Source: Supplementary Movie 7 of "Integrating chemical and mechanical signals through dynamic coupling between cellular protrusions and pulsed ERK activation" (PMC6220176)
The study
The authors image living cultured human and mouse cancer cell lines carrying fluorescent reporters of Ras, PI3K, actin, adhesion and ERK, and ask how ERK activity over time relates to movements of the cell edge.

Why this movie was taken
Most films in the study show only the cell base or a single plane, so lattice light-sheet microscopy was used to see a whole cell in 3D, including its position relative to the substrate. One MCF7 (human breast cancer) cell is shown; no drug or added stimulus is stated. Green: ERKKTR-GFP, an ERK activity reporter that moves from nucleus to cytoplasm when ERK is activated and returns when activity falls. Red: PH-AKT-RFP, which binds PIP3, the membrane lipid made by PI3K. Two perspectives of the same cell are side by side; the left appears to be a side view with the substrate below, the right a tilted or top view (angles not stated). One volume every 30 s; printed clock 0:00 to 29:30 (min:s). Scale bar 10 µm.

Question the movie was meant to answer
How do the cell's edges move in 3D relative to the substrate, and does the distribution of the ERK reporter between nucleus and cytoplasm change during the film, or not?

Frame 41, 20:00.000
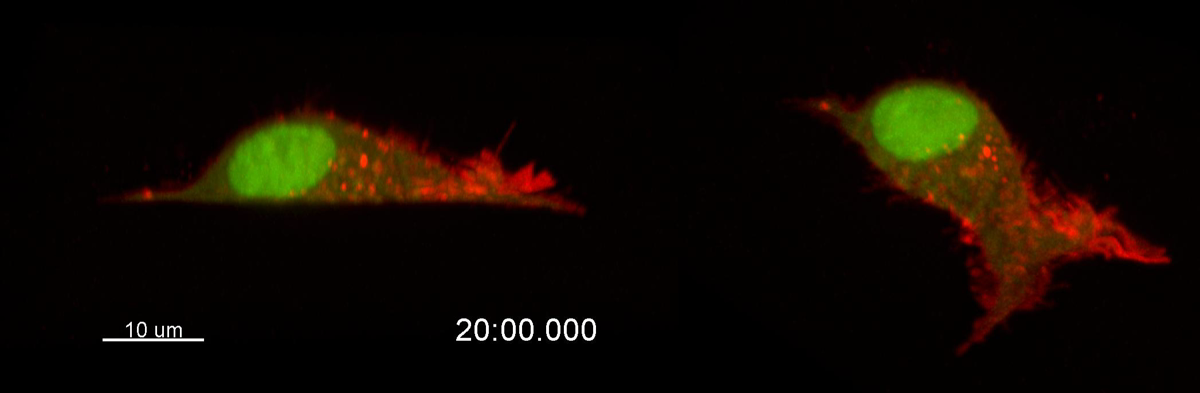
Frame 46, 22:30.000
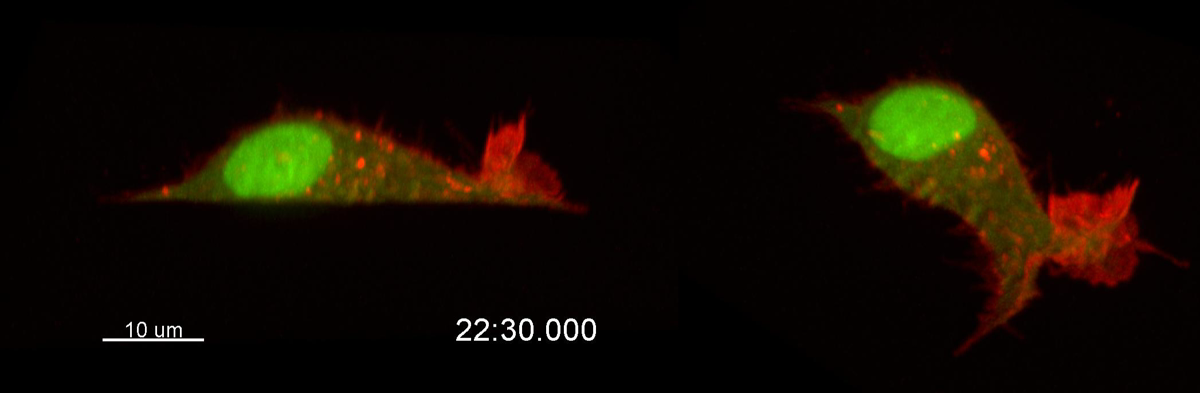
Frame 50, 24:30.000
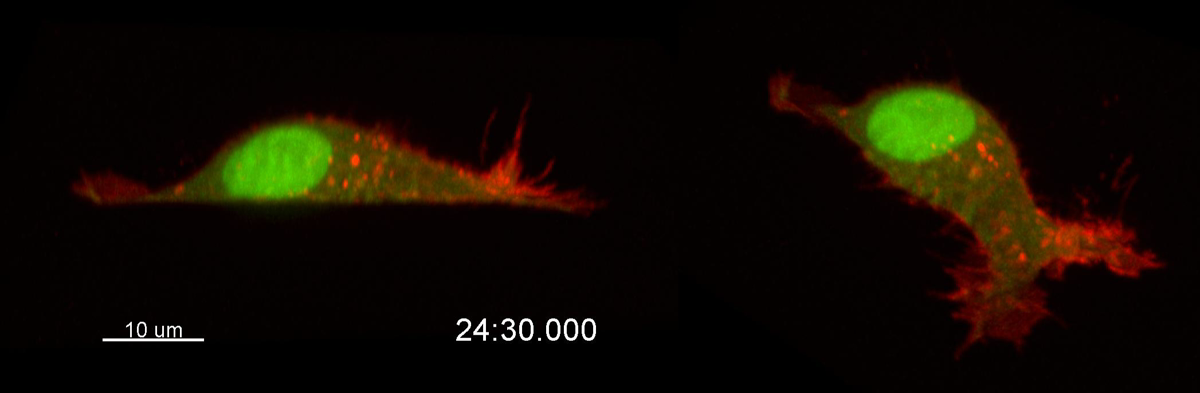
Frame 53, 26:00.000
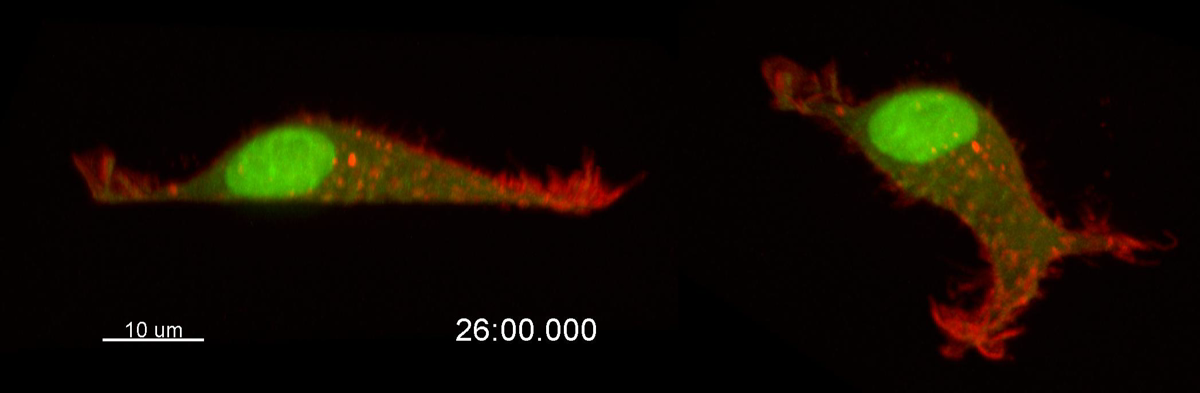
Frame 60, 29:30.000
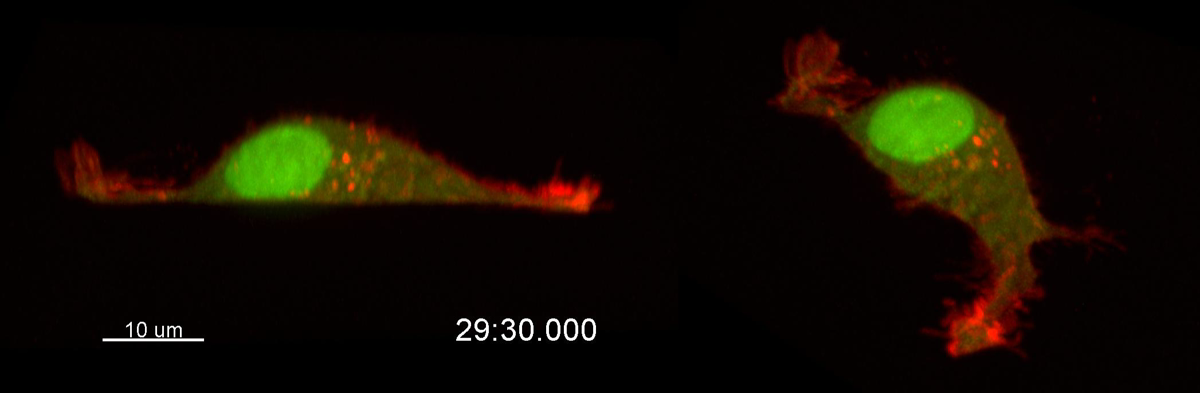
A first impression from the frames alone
Ribbed ruffle collapses into a dense mass with long spikes, then ring-like PH-AKT bodies appear at its base: a tent-pole-like macropinocytosis candidate. Seen: a ribbed, upright sheet at 22:30 becomes a compact knobbly mass by 23:30. One or two hollow PH-AKT rings of about 1-2 µm appear just inside the neighbouring extension at 23:30-24:00. Long upright spikes stand out of the mass at 24:00-24:30. A ring-like outline is visible again at 25:00. Known: lattice light-sheet work in macrophages described sheets carried by filopodia-like 'tent poles' that collapse and seal macropinosomes. Inference: this unstimulated breast cancer cell may do the same, which would make ruffles that fail to move the cell productive for uptake. The notes treat the rings and the spikes separately; their order and place suggest one process. Sealing was not resolved, and a curled surface fold is the main alternative.

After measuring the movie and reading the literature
Ruffle folds into bowl; small ring appears nearby
In one breast cancer cell a tall membrane ruffle curls into a bowl and collapses, and a micrometre-sized ring shows nearby for two frames; whether the ring is a swallowed droplet or an open fold cannot be told, and nothing shows that it came from the ruffle or from the long spikes.

The decisive tests cannot be made on this film: no raw slices, no fluid tracer, no inhibitor, one volume every 30 s. The causal test that could be made came out against the proposal. Small ring-like shapes accompany 8 of 12 ruffle drops, but also 24 of 47 other frames (p = 0.54). Everything below is one cell in one movie.

The ruffle event is real. Between 22:30 and 25:00 a PH-AKT-bright sheet on the outer branch falls from 7.5 to 3.1 µm above the substrate. At 23:00, a frame the first reader passed over, it is curled into a bowl about 6 µm across with a bright rim.

A small ring is also real as an image feature. It keeps its place at 23:30 and 24:00, about 1.0 then 1.4 µm across, with a rim 1.7-1.9 times its centre. A fainter loop lies beside it at 24:00. By 25:00 there is only an arc or patch. Ring-like shapes in single frames are common here, 83 hits in this area and in 41 of 60 frames. Holding still for two frames is not: four pairs at a one-frame lag, against one over lags of two to ten. Of the four, two are edge loops around empty background and one is a gap among folds; only this one is an isolated ring within the cell outline.

The tent-pole reading is not supported. The ring is there while the ruffle is still 5.9 µm tall, and the spikes peak afterwards. Spikes increase as ruffles drop across the film, so ribs left by a falling veil fit better; that is inference. The ring also sits about 2 µm outside the collapsing mass, on an extension where a bright ridge had just vanished.

Whether the ring is sealed cannot be told. The side view hides it behind the ruffle, and green does not dip in its centre, which a projection might mask. I put an open cup or fold at 48%, a sealed macropinosome at 40%, chance overlap at 12%; tent-pole closure at 5% within the second.

Uptake would be unsurprising. PH-Akt-rich ruffles seal into macropinosomes in macrophages, mostly by collision, and MCF-7 cells take up large dextran in complete medium. The source paper reports ruffling without ERK response, but not bowl, ring or uptake; Figs 1 and 2 and Supplementary Fig. 1 do not show this cell. What remains is one 3D example with an unproven ring.

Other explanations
1. Sealed macropinosome, any route, about 40%: evidence above.
2. Chance overlap of microvilli and folds in a projection, about 12%. FOR: 83 single-frame shapes score as high in this area, in 41 of 60 frames; 3 of the 4 persistent candidates are edge loops or gaps. AGAINST: same place within 2-3 px in two volumes, 4 pairs at lag 1 vs 1 over lags 2-10.
3. Tent-pole closure, about 5% (subset of rival 1). FOR: ribbed sheet with tapering corners at 46. AGAINST: the ring is present at 48 with the ruffle still 5.9 µm tall, and spikes peak at 49-50; no crossing or twisting of poles seen; spikes occur through most of the film.
4. Spikes are ribs or remnants left as the veil drops, about 70% (a separate question from the ring; inference). FOR: spike area after drops 255 vs 130 px elsewhere, 12 drops. AGAINST: the two measures are partly coupled, and there is no actin marker.
5. Compression, saturation or splice artefact: unlikely.

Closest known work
PMC8355319 (opened), nearest: LLSM of macrophages with PH-Akt; curving PIP3-rich ruffles seal into macropinosomes, about 88% by ruffle collision; tent-pole-like extensions in RAW 264.7, not in BMDM. Same: LLSM, PIP3 probe, ruffles and rings. Differs: macrophages, membrane marker, 5-10 s volumes, sealing followed.
PMC7048872 (opened): MCF-7 (PIK3CA E545K) take up high-molecular-weight dextran in complete medium. Same: cell line, no added stimulus. Differs: uptake assay, no 3D ruffle shapes.
PMC8042924 (opened): Rac1-driven sheets fold and close without tent poles.
PMC8652584 (opened): no MCF-7 passage.
Condon et al. 2018 J Cell Biol (tent-pole ruffling): not opened; known only through checks.
Left as new: a 3D view in one MCF-7 cell of a PIP3-probe-bright ruffle curling into a bowl, with one unproven ring nearby.

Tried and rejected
Ring detector by template: this ring is found but not ranked first (first run, a check, returned nothing). Closed-ring score: fires on ordinary texture (first run, a check, returned nothing). Persistence: at a loose 6 px and low threshold it looked weak (55 pairs at lag 1, 16-43 at lags 2-8), but at 3 px and this ring's own score it is informative (4 vs 1 over lags 2-10), so my earlier 'weak evidence' is withdrawn; 3 of the 4 pairs are not vesicles. Rings after collapse: none shown, p = 0.54 small, 0.25 all sizes; one of six rank correlations (all sizes, same frame, rho -0.31, p = 0.016 uncorrected) goes the other way and does not survive correction for six. Side-view localisation: hidden behind the ruffle. Green exclusion: no dip, uninformative in projection. Left ruffle: sheets and spikes recur, no clear closed ring in the frames viewed.

